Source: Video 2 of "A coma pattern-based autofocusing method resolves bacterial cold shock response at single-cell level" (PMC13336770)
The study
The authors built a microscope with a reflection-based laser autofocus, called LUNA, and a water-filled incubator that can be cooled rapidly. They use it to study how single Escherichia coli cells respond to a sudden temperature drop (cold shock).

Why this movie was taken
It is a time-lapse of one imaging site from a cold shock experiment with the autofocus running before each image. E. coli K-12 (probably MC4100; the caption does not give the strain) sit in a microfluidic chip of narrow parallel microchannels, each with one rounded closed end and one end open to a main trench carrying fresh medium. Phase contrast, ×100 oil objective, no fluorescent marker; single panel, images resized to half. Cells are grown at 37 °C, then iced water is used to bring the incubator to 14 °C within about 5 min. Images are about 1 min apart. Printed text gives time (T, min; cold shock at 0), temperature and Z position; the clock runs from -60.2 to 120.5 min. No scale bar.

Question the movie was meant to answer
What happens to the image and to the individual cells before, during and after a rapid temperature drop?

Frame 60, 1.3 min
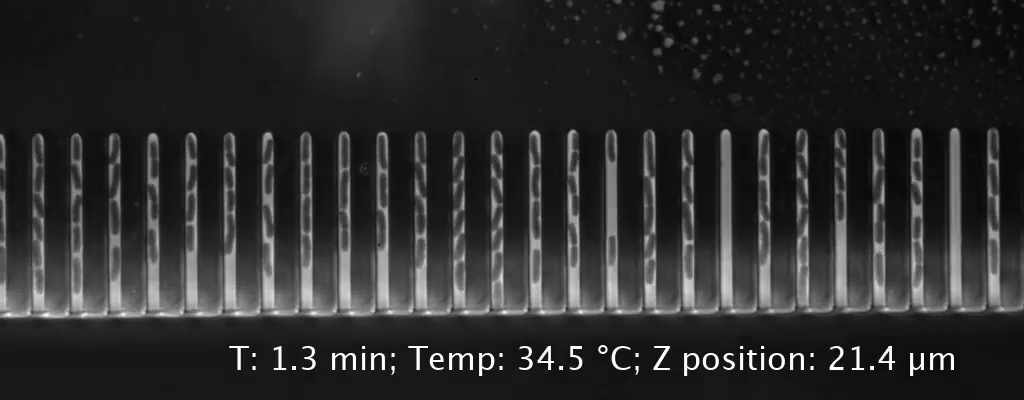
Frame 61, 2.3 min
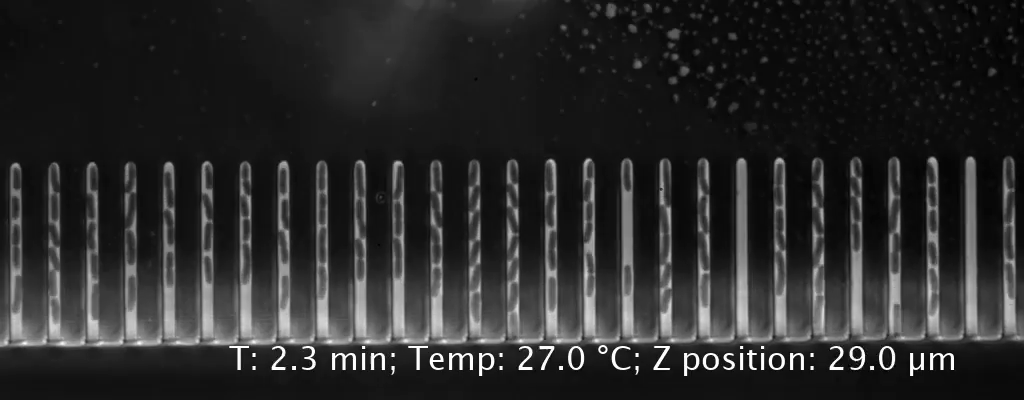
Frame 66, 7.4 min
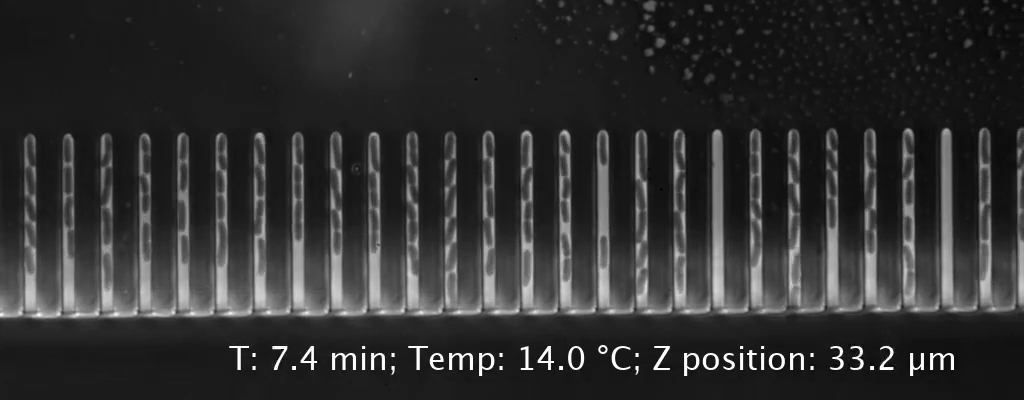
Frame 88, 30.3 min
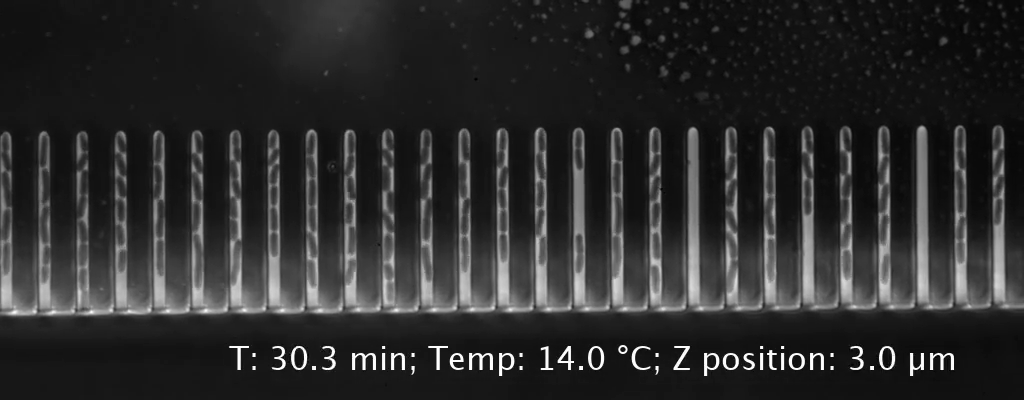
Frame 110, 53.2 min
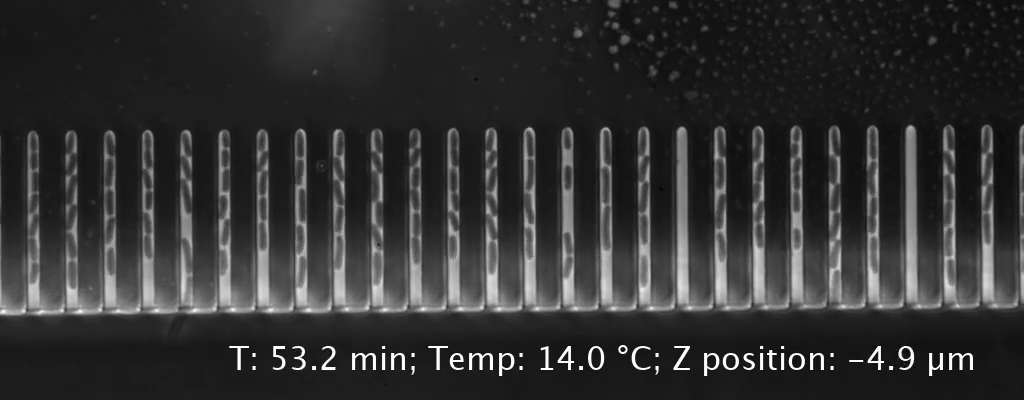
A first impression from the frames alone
Single cells cross a 37 to 14 °C shock with no lag; they elongate and divide through the period when bulk cultures are reported to stall. Seen: the sparse-channel sisters lengthen about 5-7% from 2.3 to 7.4 min and 22-25% from 7.4 to 30.3 min. They resolve into two rods at 33-37 min, and rods in other channels divide from about 22 min. Known: bulk cultures dropped to 13-14 °C are reported to stop for about one hour (PMC11525553) or lag about two hours (PMC4057180). Inference: existing ribosomes, wall enzymes and precursors may bridge acclimation. Alternatively, part of the bulk lag may reflect how culture density reports biomass, or strain, medium or true temperature may differ here. If general, the classical lag would not be a growth arrest of each cell.

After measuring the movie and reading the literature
Chilled bacteria slow down but keep growing
When E. coli cells are chilled from 37 °C to a nominal 14 °C within minutes, nearly all tracked cells slow down but keep lengthening, and some are seen dividing, during the two hours in which culture cloudiness stands still; this is the source paper's own main result.

What could not be tested comes first. The movie holds no flask culture, no reporter and no probe at the cells, so it cannot say why the cells go on growing or exactly how cold they are.

A flask of E. coli dropped from 37 to about 14 °C stops gaining cloudiness for an hour or two (1.95 h and 1 h in the two papers cited by the first reader), which has been read as growth arrest. The first reader saw that single cells here do not stop. That is right for this site. Of 130 cell tracks lasting at least ten minutes between 5 and 53 min, 128 lengthen, with a median of 0.49 per hour, and all 25 channels have a positive median. In the earliest scorable window, about 5-14 min, 65 of 66 lengthen. The same code gives 163 of 165 tracks and 1.43 per hour at 37 °C, and cell width shows no trend, so the signal is elongation and not focus. In the sparse channel both objects grow from 29-30 to about 42 pixels by 44 min, while the channel itself changes by 1%. A strict detector finds 11 divisions between 14 and 43 min, a lower bound.

Against it: 2 of 130 tracks early and 7 of 159 late do not lengthen; the first five minutes rest on two traces; Video 3 agrees only by eye and Video 1 cannot test it. 'No lag' means no arrest, since the rate falls to a third or less.

This is the source paper's headline. It is in the abstract, in the words 'no immediate growth arrest', in Figure 3, and in all nine cell-age groups of Figure 4 supplement 2. The authors also ran the matching flask: count rises, volume falls, and a scattering law keeps OD flat. Nothing in the first reader's claim is left as new.

One point is open. Summing my rates, chip cells lengthen roughly two-fold in the two-hour lag, and the authors' lineages pass about 1.4 cycles, yet batch dry mass rises about 9% in the same strain. Scattering explains why OD hides growth, not this difference. Temperature at the cells was not measured, stage drift relaxes for two hours, and the chip rate lies between published O157 rates for 14 and 17 °C, although strain and medium differ. A slightly warm chip, or an effect of perfusion, is possible and untested.

Verdict: real, correctly read, already published in the source.

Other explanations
1. Chip warmer than the printed 14.0 °C (untested). For: cell temperature not directly measured, objective heater off and objective going to ambient; stage drift keeps relaxing for about 2 h; chip rate at 2 h, 0.32 per h, lies between O157 Sakai at 14 °C (3.28 h generation, 0.21 per h) and 17 °C (1.93 h, 0.36 per h). Against: water-immersed chip; strain and medium differ; Sakai has an OD lag of 0.84 h even at 17 °C, so 2-3 °C would not remove the contrast. As contributor to rate 40%; as sole reason for no arrest 5%.
2. Perfusion or confinement supports more growth than batch (untested): 35% as contributor.
3. Batch dry mass understated by forward scatter: 25%; against it, direct protein rises only 13% (MG1655, 12 °C).
4. Focus, magnification or drift artefact: under 2%; ruler +1.1%, width flat.
5. Plateau hidden by averages: under 3% after 6 min; from 0 to 5 min only two sparse-channel traces are available from 2.3 min, so a pause of a minute or two there is not excluded by my data, though Fig. 3B and Fig. 4 supplement 2 show none.
6. A slow minority: 2 of 130 tracks (5-53 min) and 7 of 159 (54-120 min) do not lengthen; short tracks and merging can produce these, and at 37 °C it is 2 of 165. A small late-slow fraction is not excluded.
7. Pre-made ribosomes and precursors bridge the shock: compatible, untested; authors suggest constitutive cold shock proteins and continued elongation of initiated proteins.

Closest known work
Nearest: PMC13336770 (opened, the source): same finding, 784 lineages, plus the OD explanation; nothing of the first reader's claim is left as new. PMC4057180 (opened): O157 Sakai 35 to 14 °C, rich broth, OD lag 1.95 h; bulk OD only. PMC11525553 (opened): NCM3722, 37 to 13 °C, growth arrested for 1 h; bulk OD, glycerol minimal medium. PMC7685484 (opened): single-cell growth rate follows 37 to 30 °C downshifts within minutes; not cold shock. PMC9410904 (search abstract only): single-cell protein variability after cold shock, growth not its subject there. What might be left as new is only the chip/batch gap in novel_case, from setting the paper's own figures side by side.

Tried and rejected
Brute-force registration gave no output; FFT correlation used instead. Channel identity is ambiguous at frames 58-60, so no cell was linked across the shock itself. Segmentation failed in frames 61-63 (3-5 objects), so population data start at frame 64 (about 5 min). The two-fold figure partly assumes nothing before 6.4 min (2.2-fold from 6.4 min; 2.4-fold if rates of 1.1 and 0.6 per h are assumed earlier) and is an integral of medians, not one followed lineage. Track linking drops length jumps above 12%, which removes divisions and any sudden change but not a stall. Division detector is insensitive. A batch culture and in-chip temperature could not be tested. No non-growing cell control exists; width, channel length and the 37 °C tracks served instead. Against the reading: 2 of 130, 1 of 66 and 7 of 159 non-lengthening tracks; weak 3-7 min bin; chip/batch mass gap.

